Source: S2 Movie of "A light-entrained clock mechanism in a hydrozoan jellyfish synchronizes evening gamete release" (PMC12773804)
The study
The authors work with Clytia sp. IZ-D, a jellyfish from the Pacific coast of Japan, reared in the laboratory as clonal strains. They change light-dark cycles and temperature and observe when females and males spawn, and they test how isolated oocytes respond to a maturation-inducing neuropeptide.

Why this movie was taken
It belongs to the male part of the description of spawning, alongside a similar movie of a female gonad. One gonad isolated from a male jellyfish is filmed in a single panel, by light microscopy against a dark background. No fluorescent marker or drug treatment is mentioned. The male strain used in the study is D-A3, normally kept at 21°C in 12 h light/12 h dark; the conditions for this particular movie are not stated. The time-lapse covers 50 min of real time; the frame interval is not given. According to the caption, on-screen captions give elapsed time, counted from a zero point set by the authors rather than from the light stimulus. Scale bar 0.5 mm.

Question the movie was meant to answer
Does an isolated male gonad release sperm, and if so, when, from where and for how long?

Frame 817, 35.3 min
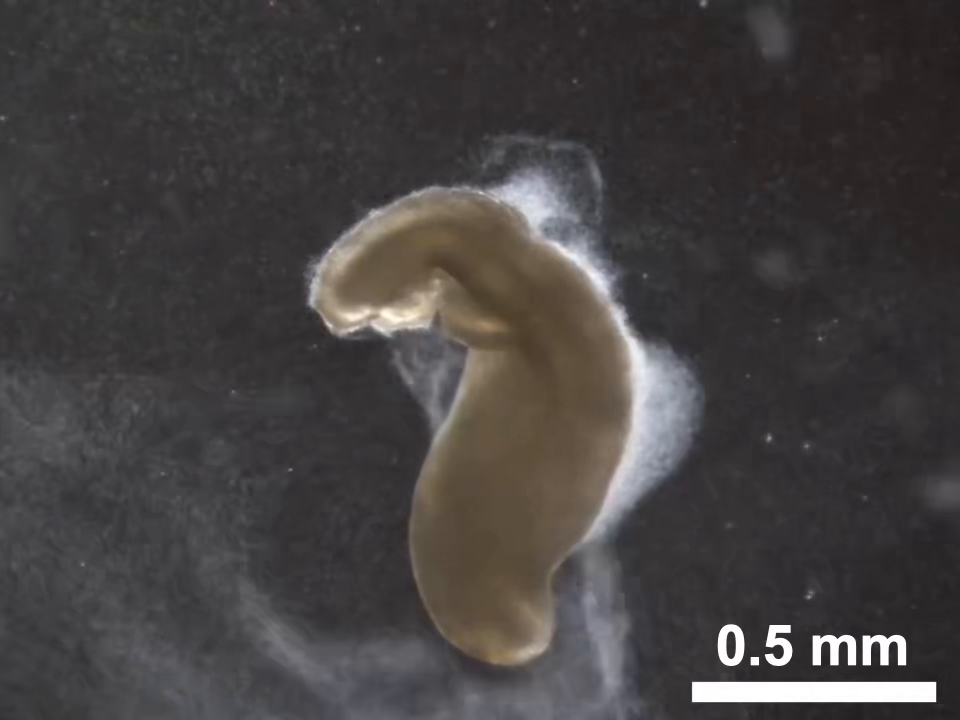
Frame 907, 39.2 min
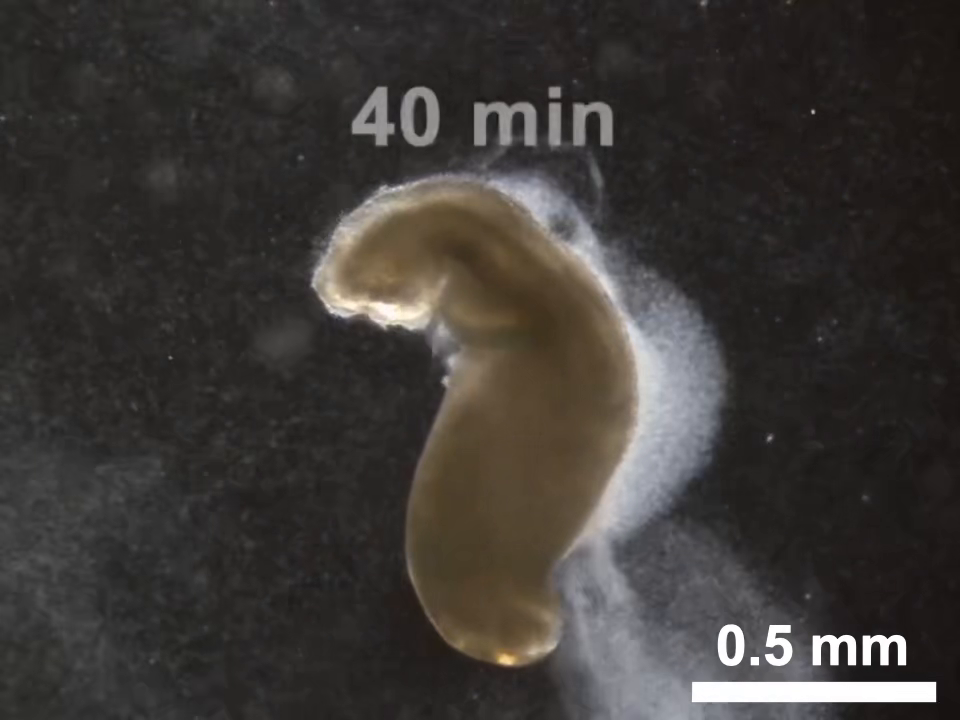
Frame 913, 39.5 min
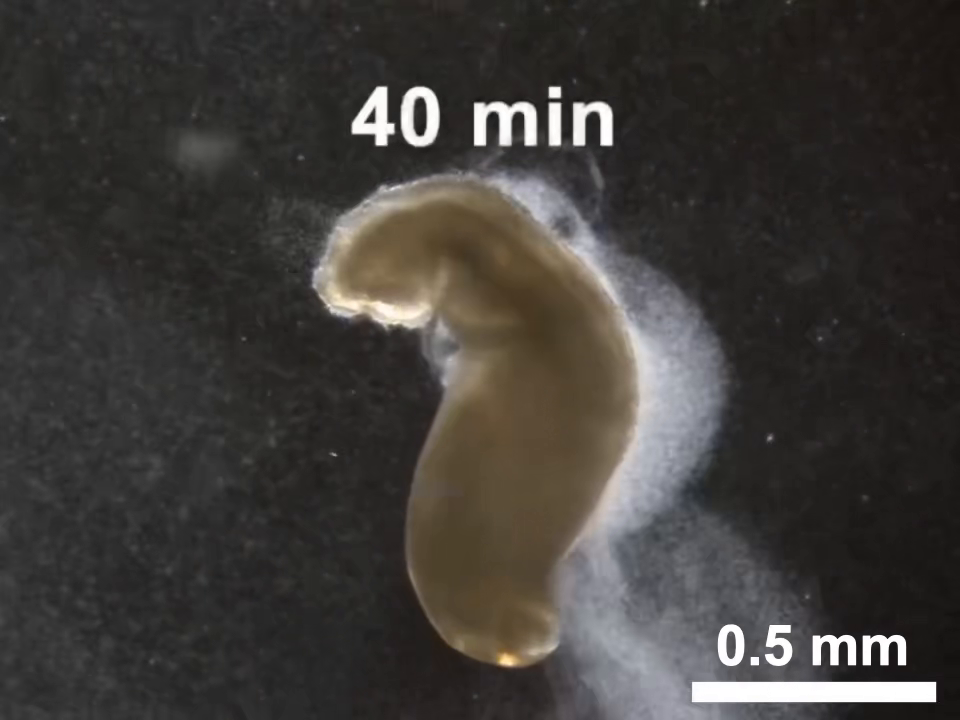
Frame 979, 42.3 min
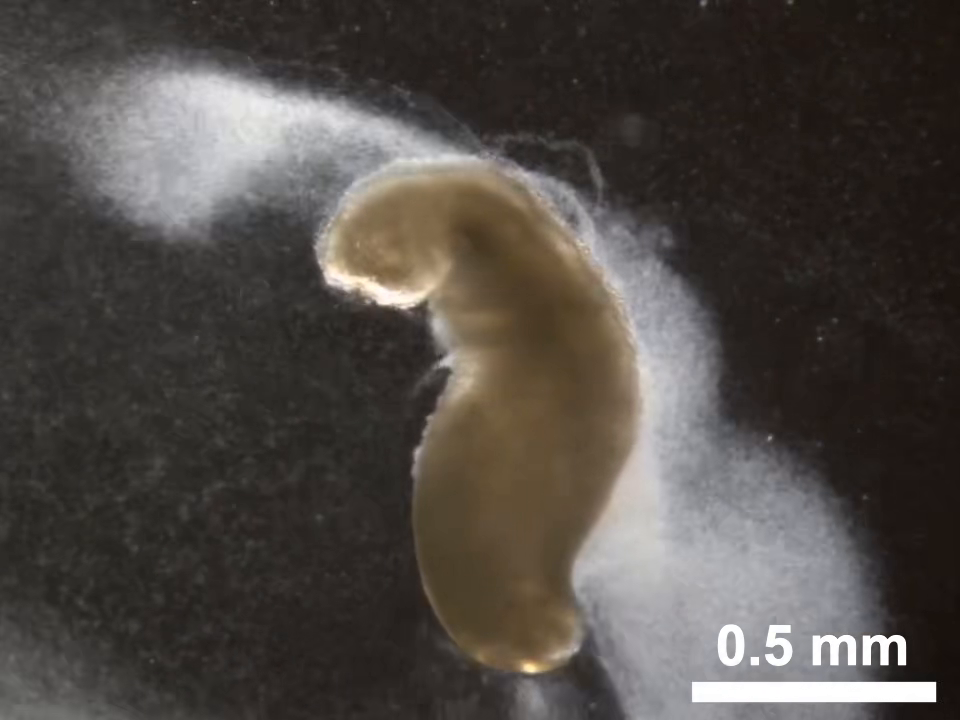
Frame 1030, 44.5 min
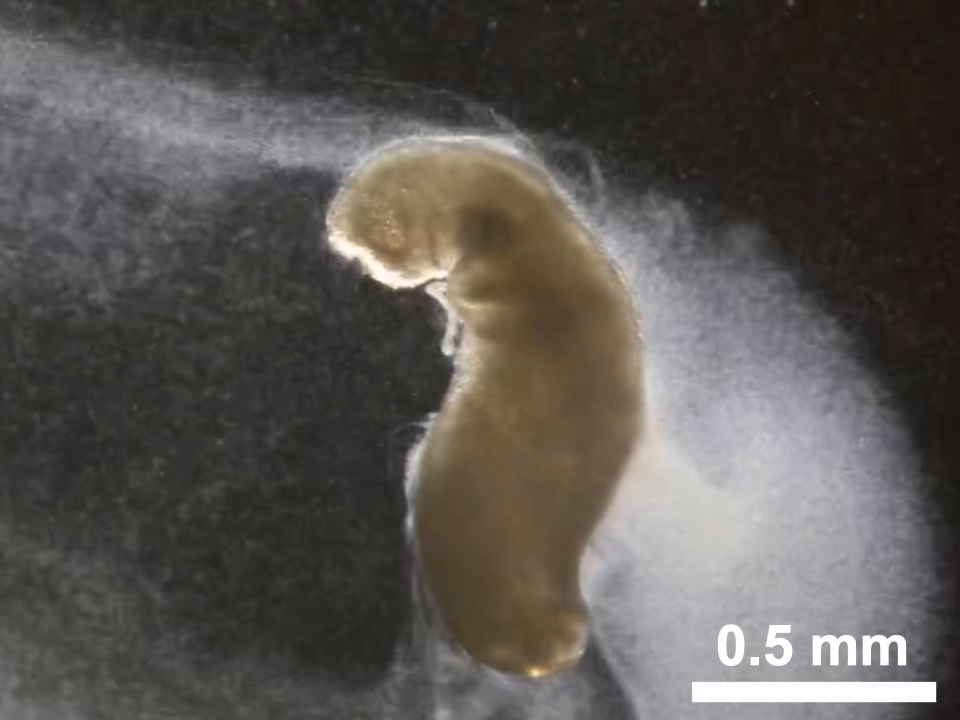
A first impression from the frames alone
A smooth-edged mass of sperm clings to the wall for about 8-10 min, then loosens. The mound appears as a tuft at 32 min and becomes a finely grained dome with a smooth outer edge by 35-39 min. Its edge creeps while veils and streams elsewhere are carried off within seconds. Its edge becomes irregular around 42-43 min and it merges into a wide cloud. This suggests that leaving the testis and dispersing are separate steps: mucus or cohesion may hold the sperm, or motility may start late. The notes mention sperm staying at the gonad surface in C. hemisphaerica males lacking the peptide receptor, which makes a signal-dependent dispersal step worth testing. A sheltered pocket of slow water is the plain alternative.

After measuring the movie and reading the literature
Sperm mound beside testis is overrun, not loosened
In one filmed jellyfish testis, a sharp-edged mound of sperm stayed against the wall for about ten minutes and was still in place when a larger burst of sperm spread over or around it; what held it there cannot be told from the movie.

What cannot be tested here comes first: single sperm are not resolved, depth is unknown, no flow was measured at the mound's edge, nothing was stained, and there is one male movie. Why the sperm stay is therefore open.

What is seen, in one mound of one gonad: between about 32 and 42 min sperm leaving the convex flank collect in a smooth-edged dome instead of streaming off. It starts as tufts, its edge creeps out at about 0.5 um/s, and from about 37.5 min it stands still some 150-190 um from the wall. Area levels off near 0.087 mm2 and the edge does not broaden steadily. Its texture outlasts a 5 s step while the cloud just below is fully reshuffled.

The claim that it then loosens is not supported. Its brightness holds to 42 min, and a larger release from the lower flank moves up past it between frames 971 and 1007, row by row, while the edge not yet reached is still in place. Much of the 'irregular edge' is two clouds meeting. Three things qualify this: the edge drew back by about 10 um beforehand, a ragged tuft lifted from the upper rim, and once covered the mound can no longer be judged. Still, there is no clear switch from held to dispersing for a separate step to explain.

I looked for water movement. Specks to the right mostly drift towards the flank: 7 of 7, 3 of 3, 10 of 11 or 5 of 7 directed tracks depending on settings, well above shuffled controls in most. But most date from the growth phase, and at mound rows during the plateau there are only 0-1 automatic tracks. So the water beside the growing mound was not wholly still, but inflow holding the finished edge is a guess. Its source is unknown; a bead survey found no surface currents in the hydrozoans it tested. Cohesion, mucus or sluggish sperm remain possible.

The paper gives onset and duration only. Its still of a male gonad shows a ragged sperm fringe on part of the surface and no dome. The nearest result is in males lacking the peptide receptor, whose sperm stayed concentrated at the gonad surface and failed to disperse. What is left as new is small: a ten-minute mass of sperm at the surface of one unmutated testis, cause untested. Beads at the wall and fast, close imaging would decide. If it recurs in normal males, brief retention alone would be weak evidence for a dispersal defect.

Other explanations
1. Mucus or sperm cohesion, about 25%. For: edge hardly widens over 4 min, texture persists 5-10 s, filmy material stays fixed at the apex and one ragged tuft lifts as a piece. Against: no film or strands seen round the dome; it is not seen to let go as a unit. Untested: staining, probing.
2. Weak or late sperm motility, about 15%. For: C. hemisphaerica sperm are described as activated by MIH to become motile and be released; persistent texture. Against: no switch to dispersal is seen at 42-43 min. Untested: single sperm not resolved at 5.2 s.
3. Dense suspension spreading slowly along the dish floor, about 13% alone; can combine with the best explanation. For: nested clouds with fronts that slow. Untested: depth.
4. Artefact, under 2%. No near-identical consecutive frames, fixed dust stays put, and a neighbouring cloud decorrelates in the same frames.

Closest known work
PMC7053711 (opened): in male MIHR-mutant C. hemisphaerica, local sperm release from ruptures in the gonad epithelium 'remained concentrated at the gonad surface and failed to disperse'. Same: sperm massed at the surface. Differs: deformed mutant gonads against one normal gonad of another species that also releases freely. Left as new: only that a transient mass can occur in an unmutated male, n=1, with cause untested. PMC5756024 (opened): MIH causes release of motile sperm; no retention described. PMC13111671 (opened): no surface currents in the hydrozoans tested. PMC10394420 and PMC7200650 (abstracts only): coral sperm motility activation; ciliary vortices at coral tissue. Searches for clinging or clumped sperm in broadcast spawners gave no match; subscription journals not searchable.

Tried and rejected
My first draft said seven of seven tracks at 15-30 um/s showed inflow at the mound. Rechecking: speeds were 7-30 um/s, two of the seven headed for the lower cloud, and varying the linking left 0-1 automatic tracks at mound rows during the plateau; claim withdrawn to 'mostly inward, few'. A first version of that recheck printed no output. Blurred blobs as tracers: many false detections, wrong depth, mixed directions. Image matching for speed inside the mound: scatter as large as the shifts, so only persistence used, and part of that depends on the codec. Edge width too noisy for a firm spreading limit.

